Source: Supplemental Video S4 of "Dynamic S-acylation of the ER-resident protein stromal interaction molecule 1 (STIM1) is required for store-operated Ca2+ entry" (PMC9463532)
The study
The authors ask whether S-acylation, a reversible attachment of fatty acids to cysteines, of the ER calcium sensor STIM1 matters for its work with the plasma membrane calcium channel Orai1. They compare wild-type STIM1 with C437S, in which its only cytosolic cysteine is replaced by serine.

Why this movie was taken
It is one of a pair (Videos S3 and S4) comparing wild-type and C437S STIM1. By order this should be C437S, but the video is not labelled, so this is not certain. HEK293 cells lacking STIM1 and STIM2 express Orai1-GCaMP6f (green, reports calcium entering at the channel) and STIM1-mRFP (red); overlap looks yellow. TIRF shows only the cell surface next to the coverslip. Images every 5 s; printed clock 0 to about 690 s. Thapsigargin (10 µM, empties ER calcium stores) in calcium-free solution is added after about 1 min; 1 mM calcium with thapsigargin is added back at 464.76 s (printed label). Scale bar 10 µm.

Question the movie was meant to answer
How do the distribution and brightness of the green and red signals behave during store depletion and calcium addback?

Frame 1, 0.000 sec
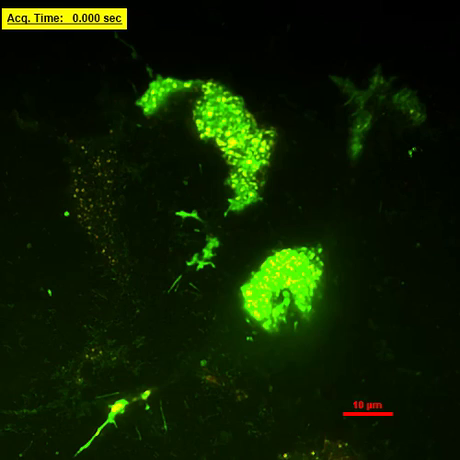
STIM1 spans the ER membrane and senses calcium in the ER lumen; Orai1 is the plasma membrane calcium channel it opens. From other work, store depletion makes STIM1 lose luminal calcium, oligomerise and move into ER-plasma membrane junctions, where it traps and gates Orai1. Thapsigargin blocks the SERCA pumps, so leak empties the ER. Calcium-free solution holds back entry until addback, separating STIM1-Orai1 assembly from calcium flux. The comparison asks whether STIM1's one cytosolic cysteine, a possible S-acylation site, matters for either step; this is probably the C437S mutant.

Before any drug, the cells do not look fully at rest. In the two brightest cell footprints, STIM1-mRFP already overlaps Orai1-GCaMP6f in many patches, densely in the elongated cell, so some STIM1 already lies at the surface beside the channel. Overexpression, partly depleted stores or constitutive junctions could explain this. Orai1-GCaMP6f is brightest in the compact, notched cell, but one frame cannot separate high channel expression from calcium already entering, and its signal looks near saturation. Expression varies: another cell shows scattered STIM1 puncta with little Orai1, and a dim neighbour shows mostly Orai1. Each cell must therefore be judged against its own baseline.

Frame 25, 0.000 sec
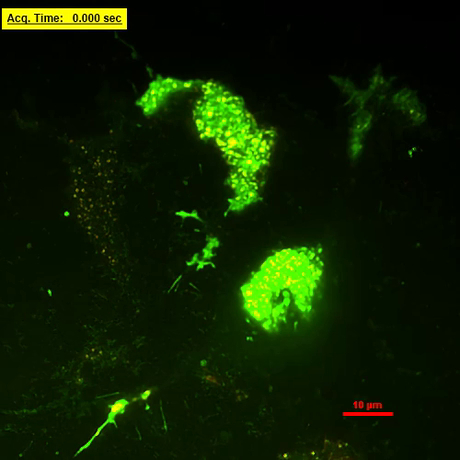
The system has not visibly changed: the printed clock still reads 0.000 s, and every STIM1-mRFP patch and Orai1-GCaMP6f footprint keeps its place and brightness, so this is probably the same acquisition held on screen. No biological time has demonstrably passed, so the unchanged pattern cannot show that the STIM1-Orai1 patches are stable at rest, and it says nothing yet about store depletion.

The open question about the bright Orai1-GCaMP6f baseline therefore remains. If calcium is already entering through Orai1 beside the pre-existing STIM1 patches, the signal should fall once external calcium is removed, even as thapsigargin empties the stores. If it mainly reflects high channel expression, it should fall much less, although saturation in the notched cell could hide a modest drop.

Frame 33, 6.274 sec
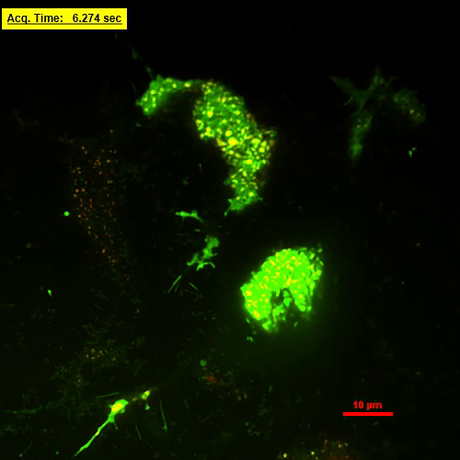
Orai1-GCaMP6f has dimmed in most cells within about 6 s, well before the stated thapsigargin addition, so store emptying is unlikely to be the cause. The elongated cell loses signal mainly between its STIM1-mRFP patches. The STIM1-rich, Orai1-poor cell keeps its puncta but loses overlapping green-channel signal. A fall in local calcium would dim GCaMP6f, but cells with very different expression and the cell-free background all fade together, so early photobleaching or an illumination change is more likely. This lower level is the safer baseline for judging the later calcium-free step.

The STIM1-mRFP patches largely hold their positions, so these pre-existing ER-plasma membrane contacts do persist for several seconds. In the notched cell, which stays near saturation, the curled strip of membrane in the notch breaks into separate patches while the adjoining lobe fills in. The cell is probably remodelling its contact with the coverslip, so local brightness there can change without calcium entry.

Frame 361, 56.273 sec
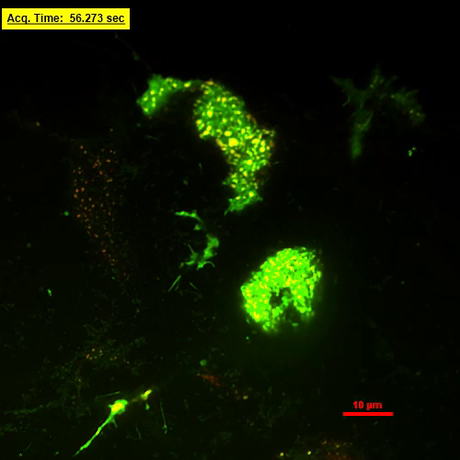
The cells are still in their pre-drug state, with STIM1 and Orai1 already sharing stable contacts. In the elongated cell, the larger STIM1-mRFP patches keep their positions for 50 s, so these ER-plasma membrane junctions persist without thapsigargin. Orai1-GCaMP6f falls only slightly more in the elongated cell and the dim neighbour, with no transient that would suggest a calcium pulse. Because the early drop gave way to a much slower decline, steady photobleaching alone does not explain it well; an illumination change or early settling fits better.

In the STIM1-rich, Orai1-poor cell, puncta stand out a little more, perhaps through slight STIM1 gathering or a small focus shift.

The notched cell changes most: membrane bridges part of its notch, leaving a dark hole, while gaps open through its far lobe. The small branched footprint nearby also becomes more continuous. Both cells are probably remodelling their attachment to the coverslip, so the elongated cell offers the steadier baseline.

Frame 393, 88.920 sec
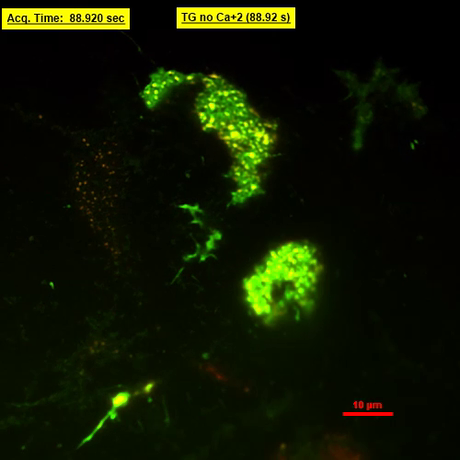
The cells have just entered store depletion in calcium-free solution: little changes up to 61 s, then an unrecorded gap of about 28 s ends with the thapsigargin label at 88.92 s. The notched cell responds most: its Orai1-GCaMP6f falls by about 13%, enough to resolve separate bright patches. Calcium withdrawal would do this if some Orai1 channels were already conducting beside STIM1. The elongated cell loses only about 4%, mainly in its patches, and the branched footprint is unchanged. The field has shifted by about 1.4 µm and focus has softened, so a few percent means little, and even the notched cell's drop is not yet clean evidence.

STIM1 shows no general wave of recruitment. The elongated cell keeps its patch pattern, and the STIM1-rich cell's puncta are fainter, probably from defocus. The exception is a small STIM1-dominated footprint on the notched cell's open side, where STIM1-mRFP is brighter and covers more area than at 61 s. Either STIM1 is beginning to gather there or that part of the ER has moved closer to the coverslip. ER leak has probably only begun to empty the stores elsewhere.

The notched cell loses the membrane bridging its notch and its lower margin becomes hazy, probably because membrane lifted off the coverslip during the solution change.

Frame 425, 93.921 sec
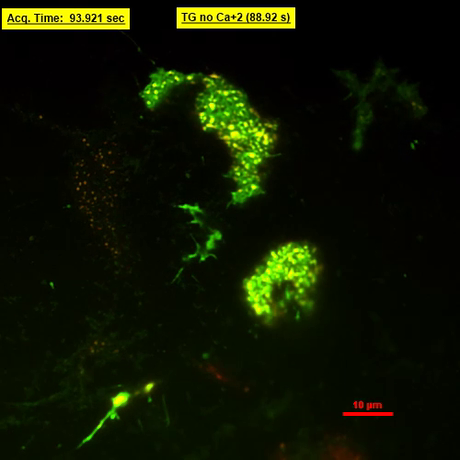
The notched cell is probably losing calcium beside its Orai1 channels as the calcium-free solution takes effect. Its Orai1-GCaMP6f dims clearly within 5 s, and the merged bright area resolves into separate patches. The elongated cell and branched footprint dim only slightly and stay in place, so a field-wide illumination or focus change explains this drop less well than the previous one. This strengthens the case that some of the notched cell's high baseline was calcium entering through Orai1 already coupled to STIM1. Further lifting from the coverslip could add to the loss, since the gap inside its notch widens slightly.

STIM1-mRFP patches keep their positions in the elongated cell, and the STIM1-rich cell's puncta are unchanged. The stronger overlap in the notched cell therefore probably reflects less GCaMP6f signal masking existing STIM1, not new recruitment. No cell brightens, so calcium leaking from the ER is not yet detectable at Orai1.

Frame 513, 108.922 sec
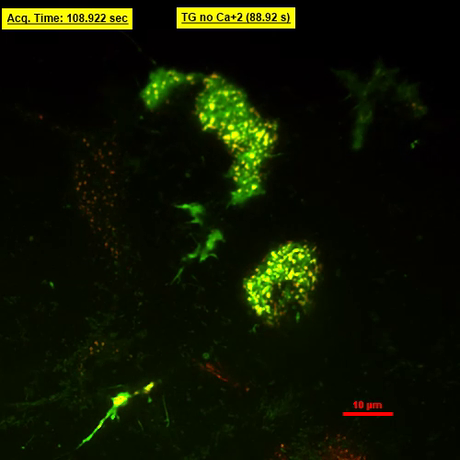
The notched cell is probably still losing calcium beside its Orai1 channels as calcium-free solution takes hold. Its Orai1-GCaMP6f falls by nearly a fifth over 15 s, while the elongated cell and the branched footprint keep their mean signal, so bleaching or a lamp change cannot explain it. Its shape and STIM1-mRFP overlap stay largely in place. The dimming leaves discrete STIM1-Orai1 patches with darker membrane between them, as expected if entry stops while the ER-plasma membrane junctions persist.

More STIM1-mRFP puncta appear around this cell's margin and inside its notch, mostly in the last 5 s. Early store depletion could be bringing STIM1 to the surface there, but STIM1 structures elsewhere in the field sharpen at the same moment, so a focus shift is the likelier cause. The STIM1-rich, Orai1-poor cell gains no puncta, which argues against a general recruitment wave about 20 s after thapsigargin.

The same focus shift blurs Orai1-GCaMP6f in the branched footprint and the elongated cell, including its side lobe and lower tip. Their smoother, filled look therefore does not show membrane settling onto the coverslip. No cell shows a clear calcium rise.

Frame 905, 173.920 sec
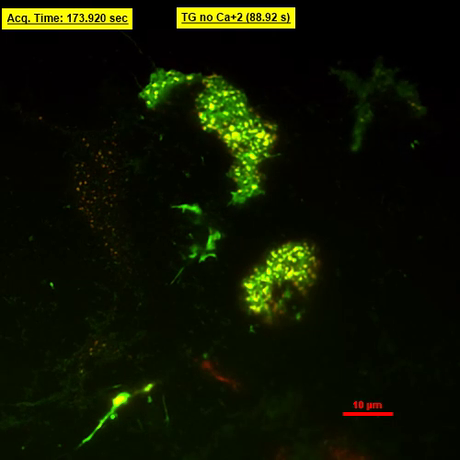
The cells are probably settling into calcium-free store depletion without building many new junctions. The notched cell's Orai1-GCaMP6f falls only about another 9% over 65 s and is levelling off, as expected once resting entry has stopped. The elongated cell looks grainier than at 109 s, most clearly in its side lobe. That is recovery from the focus loss at 109 to 114 s: its puncta were just as distinct at 94 to 104 s, so this does not show Orai1 newly gathering at STIM1.

STIM1 recruitment is not general. The elongated cell's larger patches hold their places, and the STIM1-rich, Orai1-poor cell gains no puncta about 85 s after thapsigargin. The local exception is the small STIM1-dominated footprint on the notched cell's open side. Its STIM1-mRFP area grows by roughly half, to about 28 µm², while its weak Orai1-GCaMP6f barely changes. STIM1-bearing ER is therefore moving into the surface layer there, either because stores are emptying or because the cell is spreading.

The notched cell loses patches along its notch and nearby margin, leaving haze, so membrane is probably lifting off the coverslip. The branched footprint again shows thin curved strands now that focus has returned. No cell shows a large calcium rise.

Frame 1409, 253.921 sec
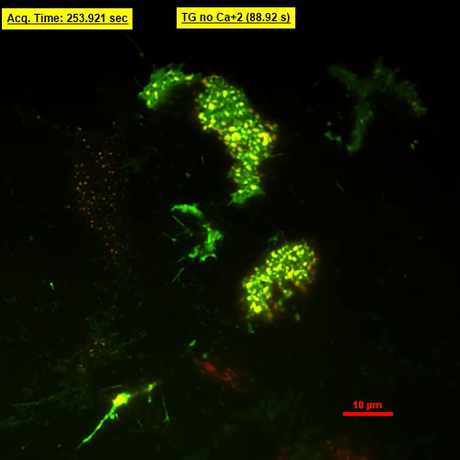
The depleted cells are probably consolidating STIM1-Orai1 junctions they already have rather than building many new ones. In the elongated cell, several overlapping patches gradually become brighter and more compact over 80 s while keeping their positions; STIM1-mRFP at its patches rises by roughly a fifth, while STIM1 between them stays level. The notched cell's patches also become rounder and better separated, and some near its lower end merge into a larger cluster. Further STIM1 oligomerisation with Orai1 trapping would do this, though closer membrane contact or sharper focus could contribute.

The elongated cell's side lobe does not follow: it looks slightly smoother, so consolidation is not uniform even within one cell.

The STIM1-rich, Orai1-poor cell gains no puncta 165 s after thapsigargin, which fits weak recruitment by this STIM1. The STIM1-dominated footprint beside the notched cell goes the other way: its STIM1-mRFP spreads to about 37 µm² and breaks into strands and spots, still with little Orai1-GCaMP6f.

No cell shows a sustained calcium rise, as expected without external calcium. The notched cell extends a small Orai1-bearing protrusion opposite its notch, the branched footprint lengthens its curved strands and the dim neighbour begins to spread, so surface remodelling continues.

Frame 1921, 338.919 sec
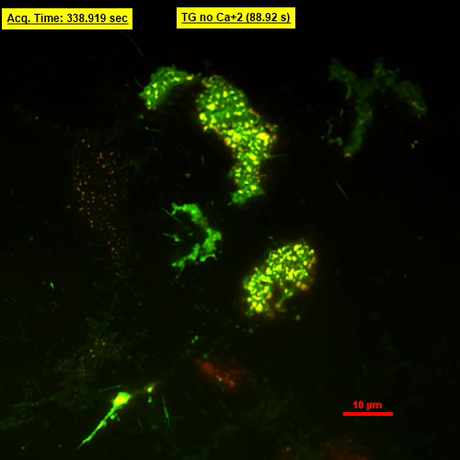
The depleted cells are probably holding STIM1 and Orai1 together in junctions near a plateau, 250 s after thapsigargin. The elongated cell keeps its overlapping patches in place with little further brightening, so the earlier consolidation has slowed. The notched cell also holds its patch contrast and mean Orai1-GCaMP6f almost constant.

New STIM1 signal is local. The STIM1-dominated footprint beside the notched cell expands most, to about 51 µm², and fills with strands and spots while its Orai1-GCaMP6f rises only slightly. A STIM1-dominated spot appears at the dim neighbour's lower tip from about 294 s and persists, and patches along the notched cell's notch sharpen as a thin Orai1-bearing strand forms beside them. New junctions could form where membrane reaches the coverslip, but settling could also bring existing ones into the TIRF layer. The STIM1-rich, Orai1-poor cell still gains no puncta.

The branched footprint broadens into a nearly continuous crescent and the dim neighbour spreads further, while the notched cell's small protrusion is lost. Spreading and retraction thus continue without a sustained calcium rise in any cell, leaving the assembled channels untested until calcium returns.

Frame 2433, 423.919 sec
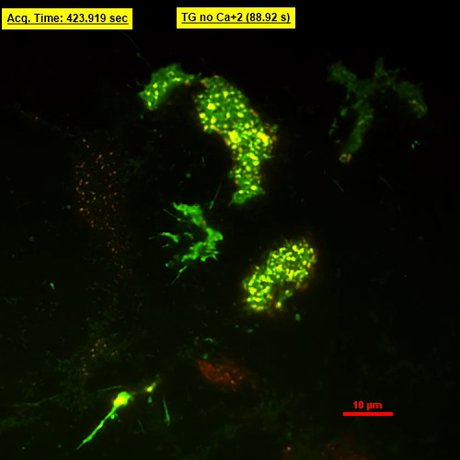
The depleted cells are probably still holding STIM1 and Orai1 together near a plateau, 335 s after thapsigargin. The elongated cell keeps its overlapping patches in place with only small rearrangements. In the notched cell, however, patches become finer and less cleanly separated, so the slow coarsening noted earlier has not continued. Its notch-side STIM1-mRFP patches fade and the thin Orai1-bearing strand is lost, probably as membrane there lifts from the coverslip.

At the dim neighbour's lower tip, the STIM1 spot grows into a small ring-like cluster, which supports local junction growth, although ER settling into the TIRF layer remains possible. The STIM1-dominated footprint beside the notched cell grows more slowly, to about 57 µm², and becomes a mesh of strands. It now has over four times the STIM1-mRFP signal it had before thapsigargin, the largest STIM1 gain in the field. A mesh rather than separate puncta suggests ER spreading close to the coverslip at least as much as junction assembly. The STIM1-rich, Orai1-poor cell gains no puncta.

The branched footprint becomes more ragged and develops more thin processes, so its crescent was also transient. No cell shows a sustained calcium rise.

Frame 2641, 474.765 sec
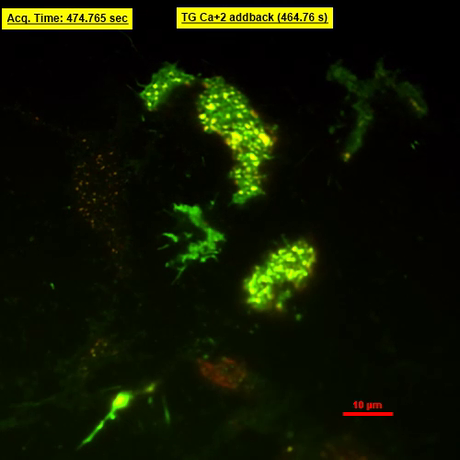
Several cells are starting to take up calcium, and the clearest is not the brightest. In the STIM1-dominated footprint beside the notched cell, Orai1-GCaMP6f above its surroundings more than doubles by 10 s after addback, while STIM1-mRFP stays level, so its mesh shifts from STIM1-dominated to mixed. A fainter footprint just beyond it brightens in parallel from almost nothing. GCaMP6f beside newly conducting Orai1 would do this. Defocus spreads and dims signal, so it cannot by itself account for a gain in one label only.

The notched cell responds too: after an unrecorded gap of about 21 s, its Orai1-GCaMP6f is about 10% higher at addback and 17% higher 10 s later, with STIM1 unchanged. Blur merges its patches but does not explain a rise in its mean.

The elongated cell gains only about 5%, in the first addback frame, together with its STIM1 label, and then stays flat, so it shows no clear entry despite dense overlap. The branched footprint, with Orai1 but little visible STIM1, also stays flat, as expected if entry needs STIM1.

STIM1 shows no new recruitment. The dim neighbour's ring-like cluster becomes a compact spot, partly because focus has softened.

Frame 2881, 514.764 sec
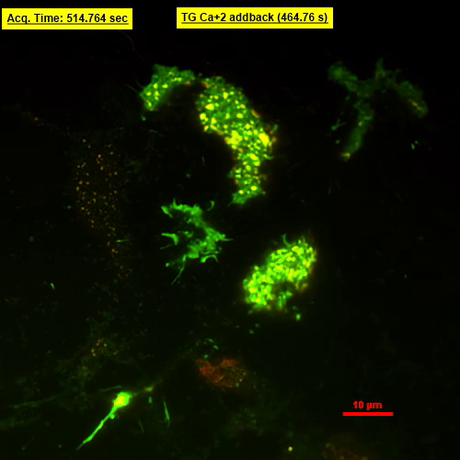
Calcium entry is near its peak 50 s after addback, but it differs widely between cells. The notched cell's Orai1-GCaMP6f climbs steadily from 475 s to its highest level at 515 s, about 37% above the pre-addback mean. The gain is larger between patches than in them, partly because the brightest patches are at the display limit. STIM1-mRFP falls slightly, so refocusing sharpens the texture but does not produce the rise. A climb over tens of seconds suggests slow spread of calcium or weak, gradual gating.

The STIM1-dominated footprint beside it reaches a plateau sooner, from about 480 to 505 s, at roughly 2.6 times its pre-addback GCaMP6f above background, then begins to fall. As focus returns, fine GCaMP6f spots stand out over its STIM1 mesh. The fainter footprint beyond it follows the same course. The STIM1-rich cell's puncta shift slightly toward GCaMP6f, which may be a weak response.

The elongated cell keeps its patches and stays flat apart from a roughly 10% gain in its side lobe. Responding neighbours make late solution arrival unlikely; weak gating there fits better.

STIM1 shows no new recruitment. The notched cell extends a curved process and its notch island becomes short Orai1-bearing strands, while the STIM1-dominated footprint develops an indentation, so surface remodelling continues.

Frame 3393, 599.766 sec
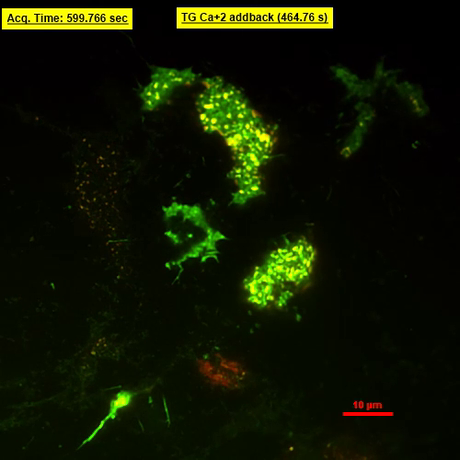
The calcium signals are probably subsiding, despite external calcium and thapsigargin. The notched cell's Orai1-GCaMP6f dims gradually over 85 s, losing over 10% of its signal and leaving darker gaps and compact, often elongated patches where STIM1-mRFP overlap stands out more. Over the same interval the STIM1-dominated footprint beside it loses some of its GCaMP6f and returns to a STIM1-dominated look, and the fainter footprint beyond loses about half its gain. Separate cells falling together, with STIM1-mRFP holding level or rising, point to slow calcium-dependent inactivation of Orai1 or calcium pumping rather than loss of junctions. Membrane lifting, seen as the notch opens and margin patches fade, could add to the notched cell's fall.

The elongated cell keeps its patches and fades only 2 to 3%, so uniform bleaching is a weaker explanation. It still shows no clear rise 135 s after addback. The STIM1-rich cell's slight shift toward GCaMP6f peaks near 535 s and then recedes.

STIM1 shows no general recruitment. The dim neighbour's tip regains its ring-like cluster, so its earlier shrinkage was probably partly defocus. The STIM1-dominated footprint resolves into streaks, probably ER strands near the coverslip. The branched footprint loses inner branches and its remaining arms thicken into a crescent, so membrane remodelling continues.

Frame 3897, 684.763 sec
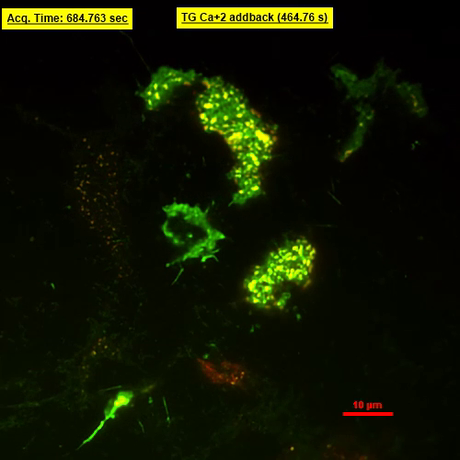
The notched cell is probably returning toward its calcium-free state, with STIM1 and Orai1 still coupled 220 s after addback. Its Orai1-GCaMP6f falls to within about 7% of its level just before addback, while the overlapping patches persist, becoming rounder and better separated. The decline is gradual, as slow Orai1 inactivation or calcium clearance would predict, but the notch also widens, so membrane lifting may account for part of it. The STIM1-dominated footprint beside it declines more slowly and keeps part of its gain, so the channels there may still be conducting a little.

The elongated cell keeps its junctions, with overlap somewhat coarser at its waist, and still shows no clear calcium rise. Visible STIM1-Orai1 overlap has therefore not guaranteed a detectable response. Little of its area is at the display limit, and its GCaMP6f also barely fell without calcium, so display saturation does not explain the flat signal and a calcium-saturated reporter is unlikely.

STIM1 shows no general recruitment; the STIM1-rich cell's puncta are little changed. The dim neighbour's ring-like cluster becomes a streak as its tip lengthens, so local STIM1 probably follows cell-edge remodelling. The branched footprint curls toward a ring, and the STIM1-dominated footprint narrows to a point with brighter puncta at its opposite edge.

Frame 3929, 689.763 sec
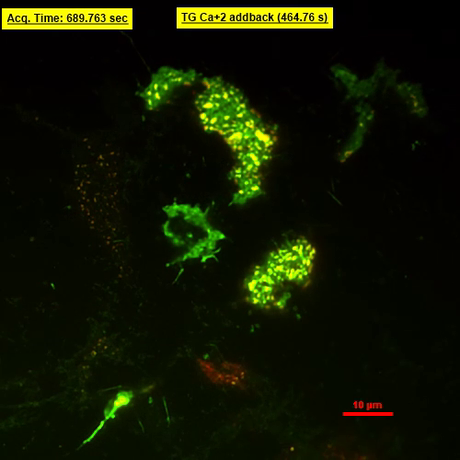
The system barely changes over these last 5 s: STIM1 and Orai1 remain together in the elongated and notched cells, whose overlapping patches keep their positions 225 s after addback. The notched cell's Orai1-GCaMP6f shows no further clear fall, but so short an interval cannot tell whether its slow decline has ended. The small Orai1-bearing loop in its notch closes into a short strand, a local membrane rearrangement rather than a calcium event. The STIM1-rich cell's puncta and the branched footprint are essentially unchanged.

Across the movie, the junctions were largely present before thapsigargin, were modestly consolidated during depletion and outlasted addback. STIM1 gathered strongly in only one small footprint. The notched cell, that STIM1-dominated footprint and a fainter footprint beyond it gave fading calcium responses, while the elongated cell, with dense overlap, stayed nearly flat. STIM1-Orai1 overlap alone therefore did not predict a visible rise. Weak recruitment and partial gating would fit C437S, which in other work reduces puncta formation and calcium entry but keeps some activity (PMC10758431). The unlabelled genotype, and cells that carried patches before the drug, leave this unproven.

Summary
STIM1 in the ER membrane senses luminal calcium and, when stores empty, gathers at ER-plasma membrane junctions to trap and open Orai1. Here, much of that assembly preceded the drug: at 0 s, STIM1-mRFP already overlapped Orai1-GCaMP6f in the elongated and notched cells. The notched cell's very bright GCaMP6f fell by about 40% after calcium-free thapsigargin arrived (61 to 109 s) while its neighbours fell by a few percent, so resting entry probably stopped; membrane lifting may have contributed. As the stores presumably emptied, existing patches became modestly brighter by 254 to 339 s, but no general wave of STIM1 recruitment appeared. The exception was one small STIM1-dominated footprint, whose STIM1 rose over fourfold by 424 s. After calcium addback (464.76 s), that footprint's GCaMP6f above background rose about 2.6-fold by 480 to 505 s, and the notched cell's rose about 37% by 515 s; both then declined. The elongated cell stayed nearly flat. Junctions persisted to 689.8 s while footprints kept remodelling.

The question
During depletion, STIM1-mRFP stays mainly in patches present at 0 s, with modest consolidation and one clear local gain. Orai1-GCaMP6f falls in the notched cell (61 to 109 s), then stays low. Addback gives transient rises in the notched cell, the STIM1-dominated footprint and a fainter footprint beyond it, peaking 480 to 515 s. The elongated cell gains about 5%, together with its STIM1 label, so no entry is evident. Overlap outlasts the response. For comparison, the paper's Video S2 shows a strong wave: STIM1 spots roughly double in number and contrast after thapsigargin, and mean GCaMP6f doubles at addback. Video S1 shows a similar STIM1 wave. Video S3, this movie's presumed wild-type partner, also starts with patches, shows no wave and ends without addback, so it cannot settle whether C437S weakens gating. In other work C437S reduces puncta and calcium entry but keeps some activity (PMC10758431), which fits this movie. None of these videos states its genotype. Clipping in the notched cell, focus changes and gaps at both solution changes limit exact sizes.

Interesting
1. STIM1 and Orai1 share patches before thapsigargin, and only the notched cell dims strongly when calcium is withdrawn. Some channels may conduct at rest. The overlap is clear; resting entry is moderately likely. In a later TIRF study by the same laboratory, cells with puncta before depletion were excluded (PMC12632593), so these cells may under-report recruitment. Calcium withdrawal without thapsigargin, an Orai1 blocker and an ER calcium sensor would test it.

2. The elongated cell has abundant overlap but almost no addback response, while dimmer neighbours respond. STIM1 could hold Orai1 there without gating it. Display saturation is not the reason, as few of its pixels are at the limit, and a calcium-saturated reporter is unlikely because its signal barely fell without calcium. Confidence in the difference is high, in its cause low. Patch-clamp and ionomycin calibration in many cells would separate these.

3. The STIM1-dominated footprint grows from a small streak (88.9 s) into a mesh (424 to 444 s), then gives the largest proportional calcium rise among footprints with clear STIM1. New STIM1 arrival, rather than old overlap, may mark responsive sites. ER following cell spreading is an alternative. The growth and the rise are fairly certain, their link is a guess. Membrane and ER-lumen markers, with untreated controls, would test it.

